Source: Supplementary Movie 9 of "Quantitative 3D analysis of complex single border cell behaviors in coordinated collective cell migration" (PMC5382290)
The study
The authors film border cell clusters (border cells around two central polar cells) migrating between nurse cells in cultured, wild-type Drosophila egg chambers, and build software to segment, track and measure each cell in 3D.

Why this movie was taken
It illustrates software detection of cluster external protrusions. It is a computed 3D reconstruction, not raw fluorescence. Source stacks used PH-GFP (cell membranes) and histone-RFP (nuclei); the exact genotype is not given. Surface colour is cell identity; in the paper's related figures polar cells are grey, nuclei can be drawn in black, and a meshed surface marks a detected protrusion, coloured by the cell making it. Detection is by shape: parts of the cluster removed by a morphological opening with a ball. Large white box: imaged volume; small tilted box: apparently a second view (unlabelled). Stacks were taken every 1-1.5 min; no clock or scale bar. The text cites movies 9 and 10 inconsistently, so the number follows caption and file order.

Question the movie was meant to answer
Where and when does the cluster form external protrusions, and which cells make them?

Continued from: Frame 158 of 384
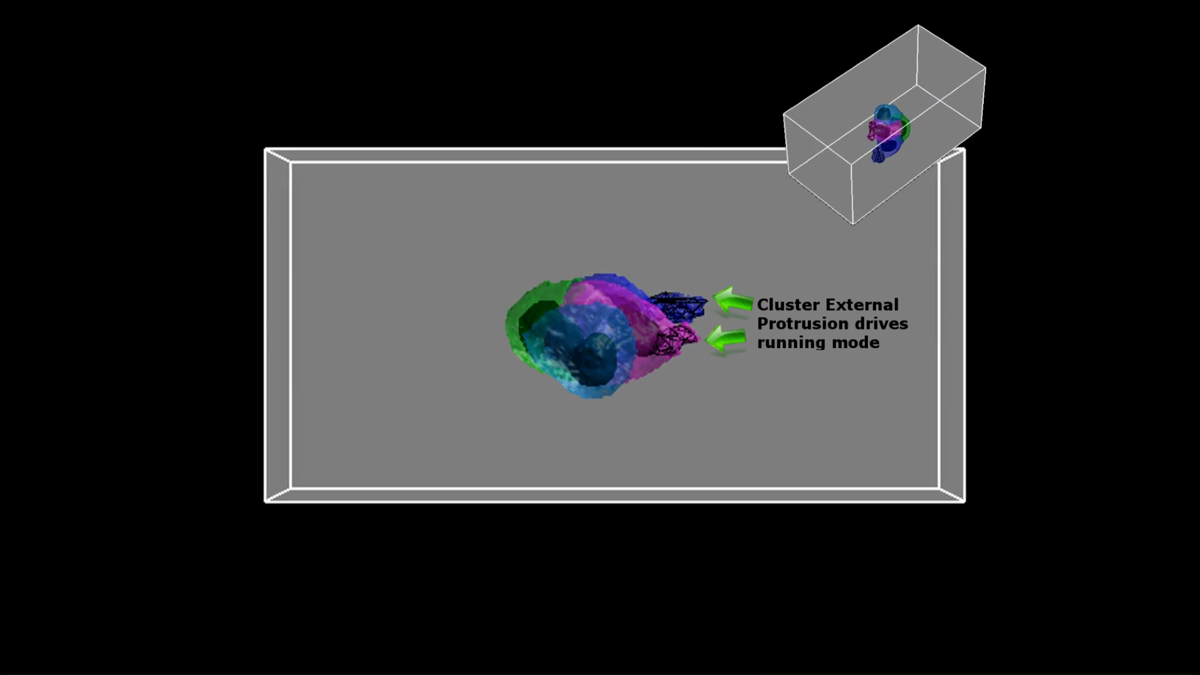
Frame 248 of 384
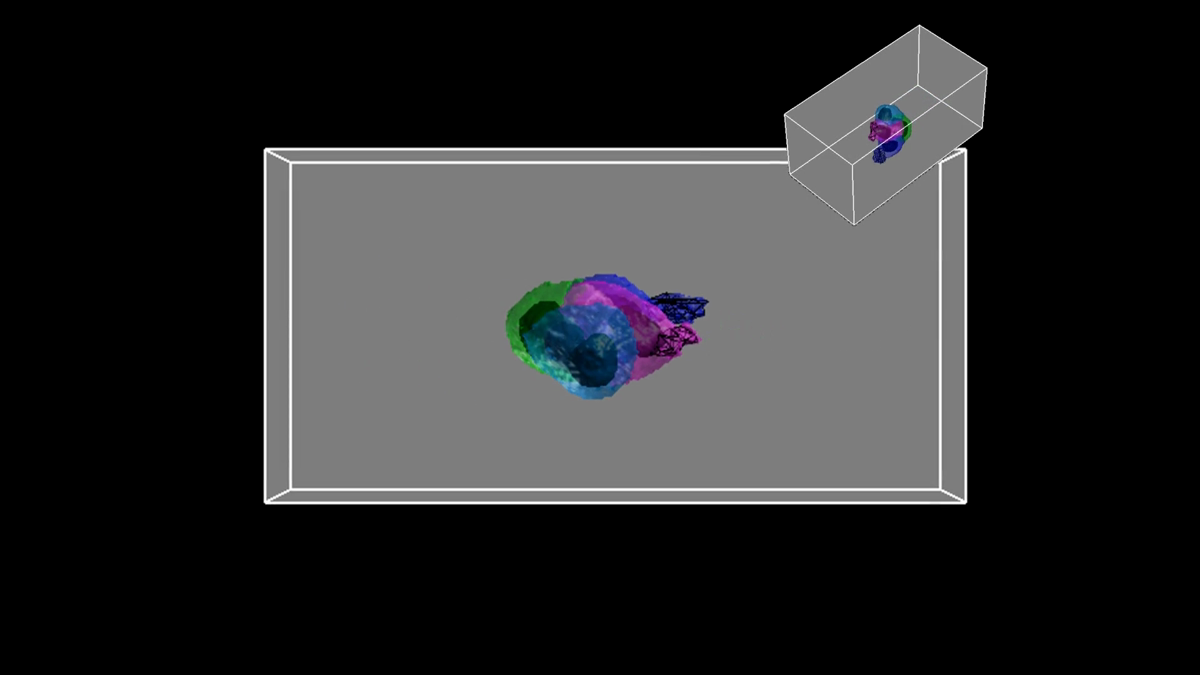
The cluster has not visibly changed: both front cells keep the same arms, and every outline and nucleus matches the previous view, down to the mesh on each protrusion. Live border cells, whose arms here have been remodelling from one stack to the next, would not hold so exactly still for 90 frames (about fifteen stacks at the earlier pace). The authors have almost certainly paused on one time point to show their label, which is now gone, so little or no biological time has passed. The stillness is therefore not evidence of a stall or of unusually stable protrusions.

The labelled claim that protrusions drive running remains untested by this interval. If the two arms are gripping nurse cells and sharing traction, the body and trailing edge should keep moving toward their tips when the sequence resumes; if the arms collapse without advance, they were more likely exploratory.

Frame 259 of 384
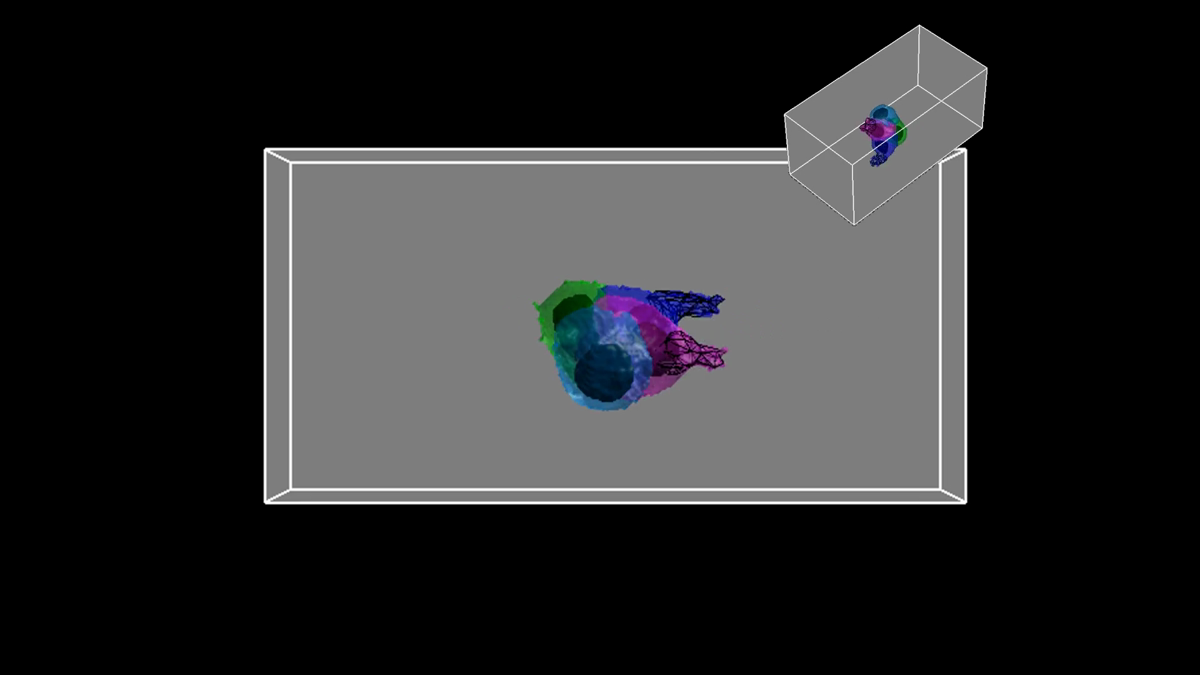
The cluster resumes moving, and its rear closes on the two front arms as they extend, so the stillness was indeed a pause. Over two steps (roughly 2-3 minutes), the flanking cell first pushes out a longer arm while the original leader's tip holds. The leader then lengthens its own arm, bringing the tips level again, and the flanking cell's arm broadens at its base. The tilted view keeps the arms well apart, perhaps in separate gaps between nurse cells.

The trailing edge advances at both steps, more at the first, and gains more ground overall than the tips, so the cluster shortens. This passes my test of continued advance without arm collapse and fits shared traction with rear contraction, though neither force is measured. The rear cell's nucleus moves forward, whereas the large follower nucleus shifts mainly sideways, suggesting some rolling or rearrangement accompanies the run. The rear cell's fine, unmeshed spikes could be retraction fibres or segmentation roughness.

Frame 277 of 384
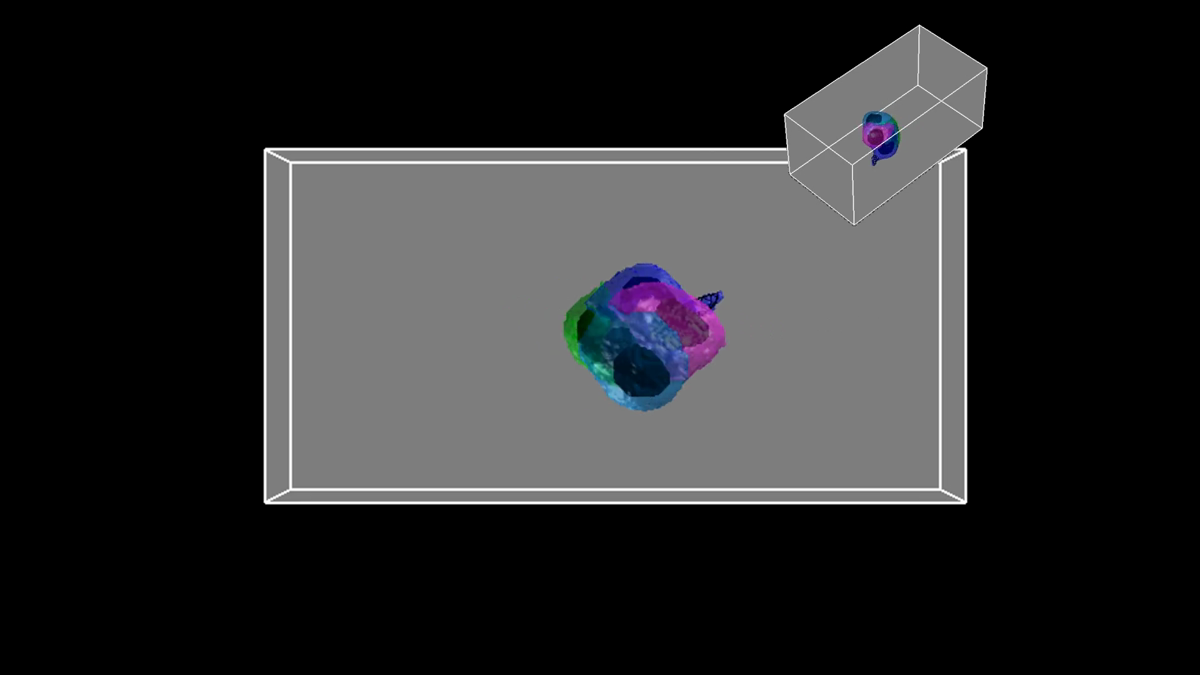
The cluster draws itself up into the space its front had been holding, changing from an elongated group with two arms to a compact, rounder one with a single small arm. Over three steps (roughly 3-4.5 minutes), the flanking cell's arm first shrinks as its nucleus moves up behind it, then briefly regrows, and finally vanishes into a broad, blunt front. The original leader's arm reaches its furthest point at the second step, then pulls back to a stub while its body and nucleus bulge out sideways.

The trailing edge and the large follower nucleus advance at every step, while the front makes no net gain. The cluster shortens but widens, as cells of roughly constant volume would if the rear contracted, probably through myosin II.

Because the arms disappear while the body keeps advancing, the shared-traction idea needs loosening: two large arms are not required throughout a run. Rounding may precede a slower or tumbling phase.

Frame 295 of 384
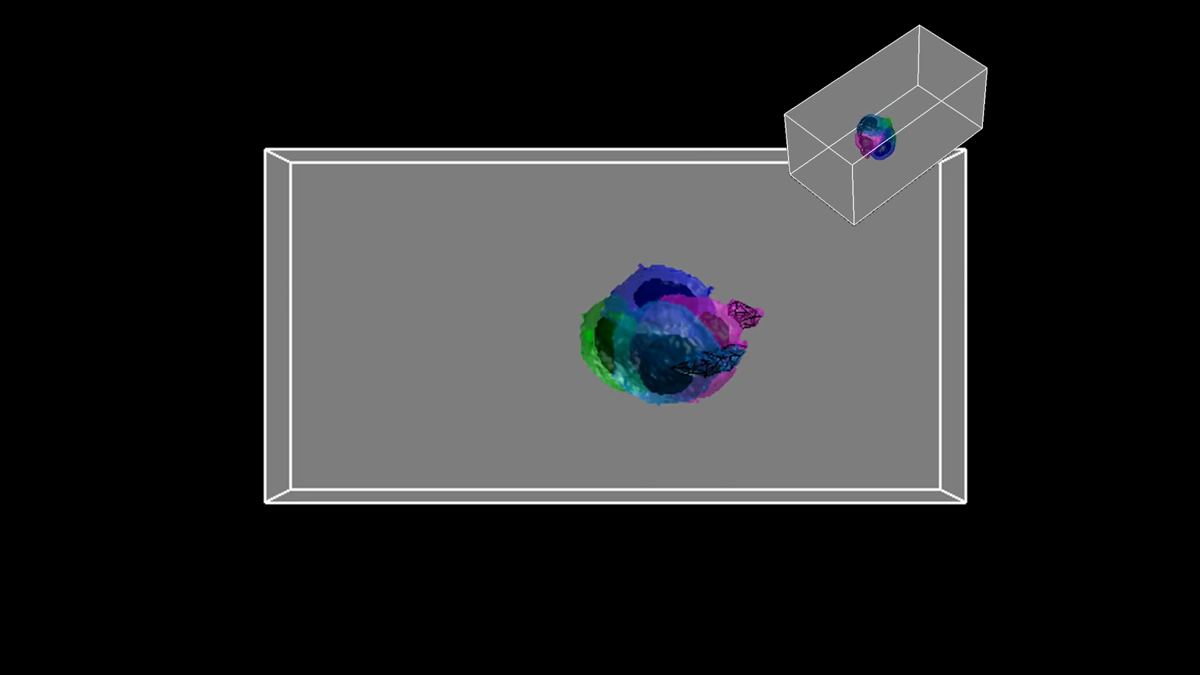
The cluster rebuilds its front with a change of protruding cells. Over three steps (roughly 3-4.5 minutes), the original leader's stub disappears first, while the large follower extends a small arm across the flanking cell. That arm lengthens and thickens past the front edge, then holds its reach as the flanking cell grows a new blunt arm that becomes the foremost point. The original leader now bears only tiny, unmeshed spikes, so a forward position does not fix its role. Perhaps guidance-driven Rac activity falls in one cell and rises in another as their exposure to ligand changes.

The follower's body and nucleus move forward over the near face, covering part of the flanking cell, whose far margin emerges on the follower's other side. This fits partial rolling or neighbour exchange, as I suspected after rounding, but the run does not stop: the trailing edge still advances, mainly at the first step. The front tip gains more overall, so the cluster lengthens again, probably starting a new extension phase.

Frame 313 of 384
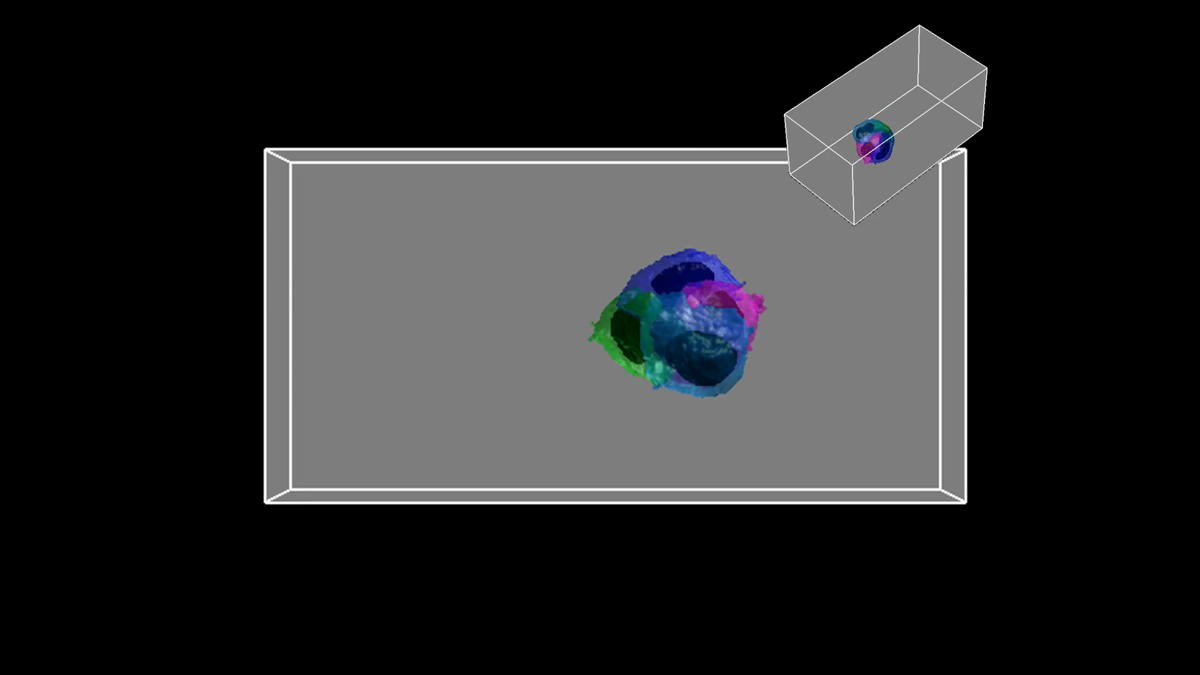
The cluster goes through another short extension-and-compaction cycle, ending with no detected protrusion. Over three steps (roughly 3-4.5 minutes), the flanking cell's arm thickens, then broadens to a blunt end, and finally collapses to a ragged front edge. The follower's arm shrinks steadily to a sliver and vanishes. The original leader briefly regains a small meshed patch along the base of the flanking cell's arm, so it was not wholly inactive.

The foremost tip ends almost where it began, so the extension phase I expected was short-lived. Meanwhile the follower's nucleus moves forward at every step, bringing its body up to the front and covering more of the flanking cell. The other nuclei and the trailing edge advance mainly at the last step, as the arms disappear. The rear cell tapers to a fine, unmeshed spike, perhaps a retraction fibre left as adhesion releases. This again fits rear contraction, probably by myosin II, filling space the front had reached, with neighbour exchange or rolling continuing.

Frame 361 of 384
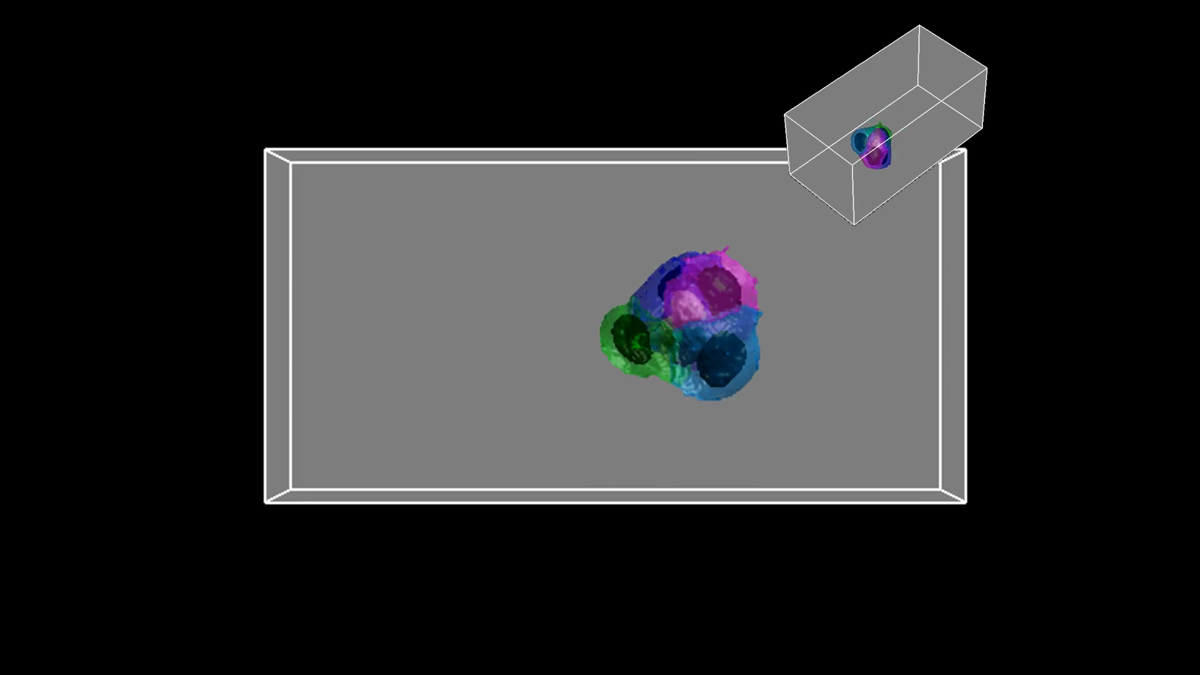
The cluster switches from running to reshuffling in place: over eight steps (roughly 8-12 minutes) no forward protrusion is detected, and neither the front nor the body gains clear ground. The one detected outgrowth lasts a single step, at the third. It lies on the near face, mostly over the flanking cell and reaching across the rear cell, so it probably belongs to the flanking cell and points over neighbours rather than ahead. This supports my guess that rounding could precede a tumbling phase, and fits the authors' link between external protrusions and running, though only as a correlation. In other work, compact clusters lacking large protrusions, with continuous actomyosin cables around them, also move slowly and often switch back (PMC9556596); cables are not imaged here. Without a sustained outward hold on nurse cells, traction probably goes into cells crawling over one another.

The flanking cell moves most. Reduced at first to a thin rim at the front behind the follower, it emerges on the near face between follower and original leader, makes the brief outgrowth there, spreads with its nucleus, and swings to the leading side in the last step. It increasingly covers the old leader's nucleus, while the rear cell stays put and the follower remains near the front. Such uneven movement suggests neighbour exchange as well as rolling. The short spikes on the front cells are unmeshed, so none yet counts as a new leading arm.

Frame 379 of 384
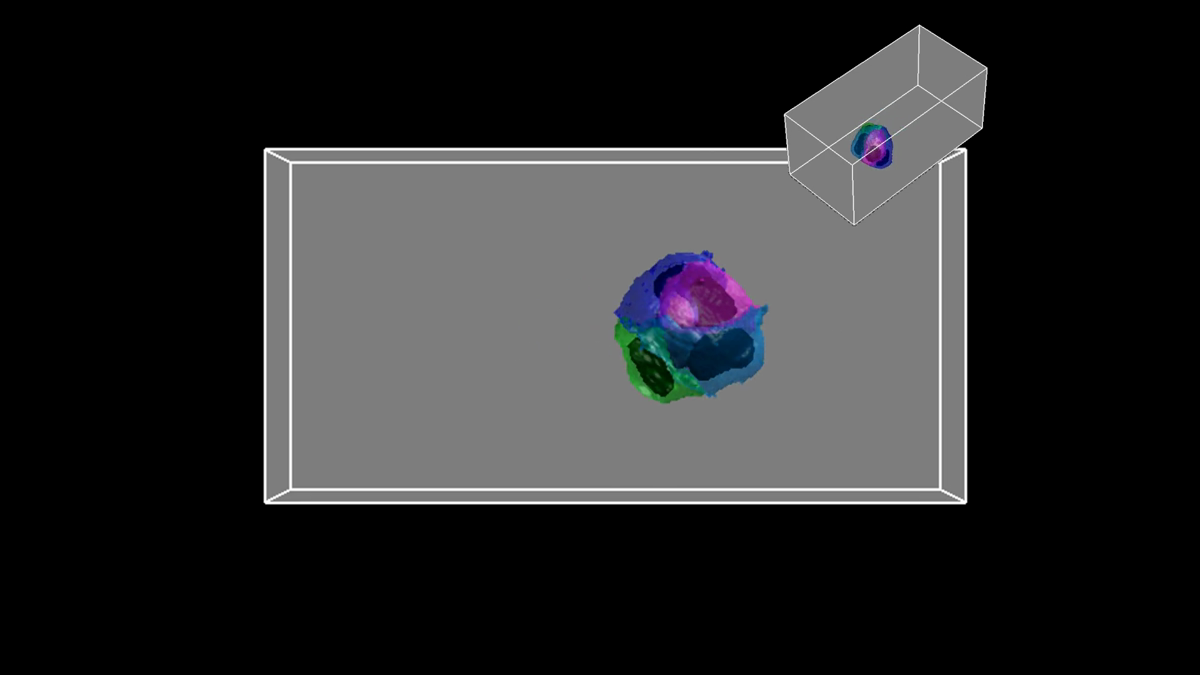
The cluster stays in its reshuffling phase and packs more tightly: over three steps (roughly 3-4.5 minutes) no protrusion is detected and the front gains almost no ground. The rear cell, which had stayed put, now makes the largest move. In the first step it swings forward and sideways, nestling against the follower as its nucleus elongates; afterwards it barely advances. The trailing edge therefore moved by tucking in one cell, probably through rear contraction and strong E-cadherin contacts between neighbours, rather than by moving the whole group.

The old leader meanwhile spreads backward until its edge is level with the rear cell's, so the cell that began at the front now shares the back. The flanking cell's nucleus slips back, then partly returns. These unequal paths again favour neighbour exchange with some rolling.

In the last step the follower turns angular and its nucleus stretches along the migration axis. Its small front spike is unmeshed, so renewed running remains only a possibility.

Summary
Border cells move as a group: guidance ligands raise Rac activity at the front, actin-rich arms grip nurse cells through E-cadherin, and myosin II probably helps draw the rear in. None of these molecules is imaged here. Excluding the pause (about frames 158-248), the movie covers 47 steps, roughly 47-71 minutes. The cluster's centre advanced about one and a quarter of its starting length, nearly all of it before frame 313.

It began with one leader's protrusion (frames 1-19), then tried brief side and rear outgrowths (25-49), with all four visible cells protruding at 31, before refocusing forward (61). A forward flanking cell then built a second front arm (67-109), and the two cells alternated or shared the front (127-259). Their tips often stalled while the rear caught up, so the cluster advanced by repeated extension and compaction. It rounded up by 277, with further short-lived arms at 283-307. From 313 to 379, roughly 11-16 minutes, no forward arm was detected, only one single-step outgrowth on the near face (331); the cells reshuffled with little forward gain.

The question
Protrusions formed mainly at the front, from frame 1 until shortly before 313. Rear and side ones were brief, mostly at 25-49, with small or large near-face patches for one step each at 67 and 331. The original leader made them first (1, 19, 61). The forward flanking cell made a side one at 31 and front ones from 67 on (91, 109, 151), and probably the one at 331. The cell that began at the rear made some at 25-43 and a front one at 283-307. The other flanking cell made one at 31 and a rear one at 49.

The movie answers this partly. The mesh usually shows place, time and owner clearly, but shape-based detection may miss thin spikes or reassign boundaries, and one view can hide a protrusion the other shows. Nurse cells are undrawn, polar cells are not identified, and the authors' "drives running" label is supported only by correlation.

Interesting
1. The order nearly reversed: the original leader ends at the back, while the initial rear cell, my later "large follower", ends at the front (1, 379). Position may not fix role. Border cells are known to alternate positions in the later phase of migration (PMC8129793). I am fairly sure, if cell labels are tracked correctly; photoconverting single cells would test this.

2. The two front arms alternated (91-151), then coexisted (158-259). Cells may restrain one another, or cycle independently while occupying separate gaps between nurse cells. In other work, changing Rac activity at one cell's actomyosin cable or protrusion alters protrusion in the others (PMC9556596). The pattern is visible but the cause here uncertain. Imaging a Rac sensor while photoactivating Rac in one cell would test for restraint; visible nurse-cell borders would test for separate gaps.

3. The rear kept advancing as arms shrank (127, 277, 313). Rear contraction may move the body into space that the arms opened; active myosin II is enriched at the rear and at protrusion bases in other clusters (PMC6718686). I am moderately sure of the sequence, less of the mechanism, because recession and rolling also alter outlines. Imaging myosin II and inhibiting it locally at the rear, in several clusters, would test this.

